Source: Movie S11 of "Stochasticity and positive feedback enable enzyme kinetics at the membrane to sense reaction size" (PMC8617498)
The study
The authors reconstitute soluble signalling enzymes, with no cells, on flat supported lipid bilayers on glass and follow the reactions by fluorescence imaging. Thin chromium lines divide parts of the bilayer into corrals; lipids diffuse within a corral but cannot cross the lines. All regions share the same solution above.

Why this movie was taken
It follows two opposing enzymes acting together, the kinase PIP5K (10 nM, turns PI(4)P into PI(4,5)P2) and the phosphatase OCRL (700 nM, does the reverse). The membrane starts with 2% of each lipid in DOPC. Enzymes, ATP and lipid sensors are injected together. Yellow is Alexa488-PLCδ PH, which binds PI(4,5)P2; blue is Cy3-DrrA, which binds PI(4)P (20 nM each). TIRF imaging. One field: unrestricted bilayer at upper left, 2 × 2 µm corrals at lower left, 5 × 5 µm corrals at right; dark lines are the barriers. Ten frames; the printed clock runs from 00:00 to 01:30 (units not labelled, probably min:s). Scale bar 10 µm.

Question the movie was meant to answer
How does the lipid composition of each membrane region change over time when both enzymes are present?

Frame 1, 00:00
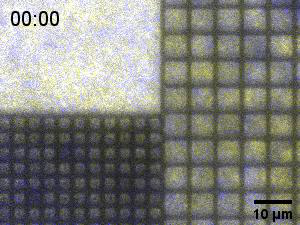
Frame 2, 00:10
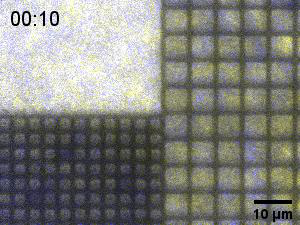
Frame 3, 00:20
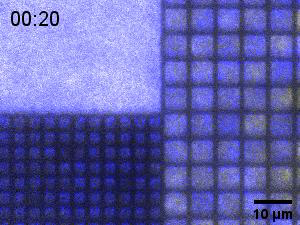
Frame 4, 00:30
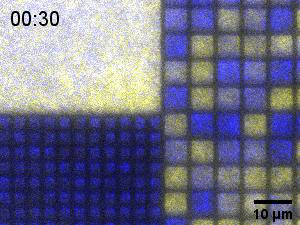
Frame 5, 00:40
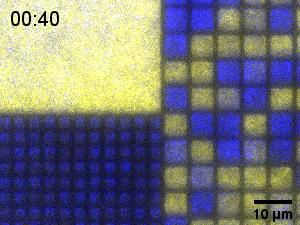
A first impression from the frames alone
The whole membrane passes through a transient PI(4)P lean before the open bilayer and more than half of the 5 µm corrals reverse. Seen: the balance swings toward DrrA everywhere at 00:20, then the open bilayer returns to balance by 00:30 and becomes PLCδ PH-rich. A simple two-state race from an equal start would not require this undershoot. Inference: abundant OCRL acts at once, while PIP5K needs time to build product feedback. The low-PI(4,5)P2 interval may be when few kinases decide the fates. The alternative is a sensor-loading or display-scaling transient, since DrrA could bind late or displace signal.

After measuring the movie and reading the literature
Membranes dip towards PI(4)P before the kinase wins
In one movie, the open membrane and 21 of 38 measured 5 µm patches briefly lost signal for the kinase's lipid product and then regained it, while the 2 µm patches only lost it; whether all of this brief loss is lipid change rather than dye behaviour was not tested by a control.

What is missing comes first. No sensor-only control, enzyme-last run, OCRL titration or second competition movie exists among the files, so the cause below is inferred from one movie with one frame at the minimum.

What is seen is clear. On the open bilayer the PI(4,5)P2 sensor goes 226, 172, 224 and ends at 243. All 38 segmented 5 µm corrals lose yellow and gain blue at 00:20. Twenty-one end yellow, and 21 of 21 have their minimum exactly there and gain yellow by the next frame; 17 end blue. The 39 measured 2 µm corrals fall and keep falling, so the swing-back is not general to every region.

Is it lipid or dye? The yellow fall is largest in 2 µm corrals whatever background is assumed, though open and 5 µm membranes cannot be told apart. Of the 19 corrals that kept most yellow, 15 end yellow; of the other 19, 6 do. This favours a lipid change. Other measurements speak against a simple story. Blue at 00:20 has no relation to fate (AUC 0.50). Blue before the dip does: later-yellow corrals were already slightly bluer (detrended AUC 0.77, p=0.004, uncorrected). Blue also saturates on the open bilayer, is higher at 00:20 than later for corrals of equal yellow, and declines in 2 µm corrals while yellow still falls. A DrrA overshoot is therefore mixed in, a sensor share of the yellow fall is not excluded, and pre-existing corral differences may contribute to fate.

The likely cause is ordinary kinetics. OCRL at 50 nM converts at about 0.01 per second in Movie S3; scaled linearly, 700 nM has a half-time of 5-6 s, within one frame. PIP5K alone starts slowly and sigmoidally. A one-variable system with instant feedback cannot undershoot and then let the kinase win; slow kinase loading or a 2-4 s delay can. Published dwell times of 1-3 s make binding lag alone rather short. That few kinases decide fates during the dip is untested, and two outcomes also arise from 4% PI(4)P.

The source prints the 00:20 frame in Fig. 4A but calls the large-area course smooth and plots no trajectory. The nearest other paper opened, PMC9470164, uses the same design and has a time course I could not view. What remains is a quantified, unremarked transient of modest interest.

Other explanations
1. Sensor-loading transient at injection as the main cause (about 25%). For: sensors are injected with the enzymes; blue overshoots at matched yellow and in 2 µm corrals; frame 3 blue carries no fate information. Against: the channels move oppositely, the yellow fall is unequal by size and related to fate, and sensors are already bound and steady in frames 1-2. Deciding control (sensors without enzyme) not available.
2. Enzymes masking PI(4,5)P2 from PLCδ PH (about 5%). For: 700 nM OCRL present. Against: masking should persist, but yellow passes its start by 00:40 on the open bilayer. Not tested.
3. Display scaling, flicker or codec as the whole cause (about 5%; certain contributor to apparent size). For: open-bilayer blue 63% saturated and yellow partly clipped. Against: opposite signs and unequal drops in unsaturated corrals.
4. Bleaching or focus drift (under 2%). Against: recovery within one frame.
5. Staggered arrival of enzymes during mixing (a form of the main explanation, not separable). For: a delay deepens the modelled dip. Against: no direct evidence; the open bilayer is even at frame 3, blocks 164-175.
6. Fate set by pre-existing corral differences rather than by the dip. For: frame 1-2 blue predicts fate (detrended AUC 0.77, p=0.004, uncorrected). Against: frame 1-2 yellow does not, and the separation becomes near complete only at frame 4 (AUC 0.99). Not excluded; it concerns fate, not the existence of the dip.

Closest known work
- PMC8617498 (source, opened in passages): nearest known result. It shows the dip in a Fig. 4A still; it does not describe, quantify or explain it.
- PMC9470164 (Hansen et al. eLife 2022, opened in part): nearest other paper. Same design, PIP5KB against OCRL or DrrA-OCRL in 5 µm corrals from 2% PI(4)P + 2% PI(4,5)P2, with a bistable time course (Fig. 7C). The passages read mention no initial dip; I could not view Fig. 7C, which may show one.
- PMC11405805 (opened in passages): PIP5KB dwell times; no competition dip in the passages read.
- Hansen et al. PNAS 2019 (tried as PMC6660746, an id recalled from memory; not in the open collection): not read, and the likeliest place for full trajectories.
- PMC13483921 (search opening only): MavQ/SidP patterns with other enzymes.
What is left as new: the per-corral measurement that 21/38 corrals fall and recover, that the 2 µm corrals only fall, and that the yellow kept at 00:20 relates to fate.

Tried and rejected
- Global flicker or uniform sensor change as the whole cause: disfavoured by opposite channel signs, unequal falls and the yellow-fate link.
- Blue as a composition measure: rejected for saturation and overshoot.
- Blue at frame 3 as a fate predictor: none (AUC 0.50).
- "Nothing before the dip predicts fate": rejected; true for yellow, false for blue. My first draft had wrongly left this aside.
- Reversal in every region: rejected; 0 reversal in the 2 µm mean and 17/38 5 µm corrals end blue.
- Open bilayer dips less than 5 µm corrals: not supported (24% against 25%, background unknown).
- Fate set by row or column position: no (AUC 0.55, 0.48).
- Instant feedback in one variable: no undershoot.

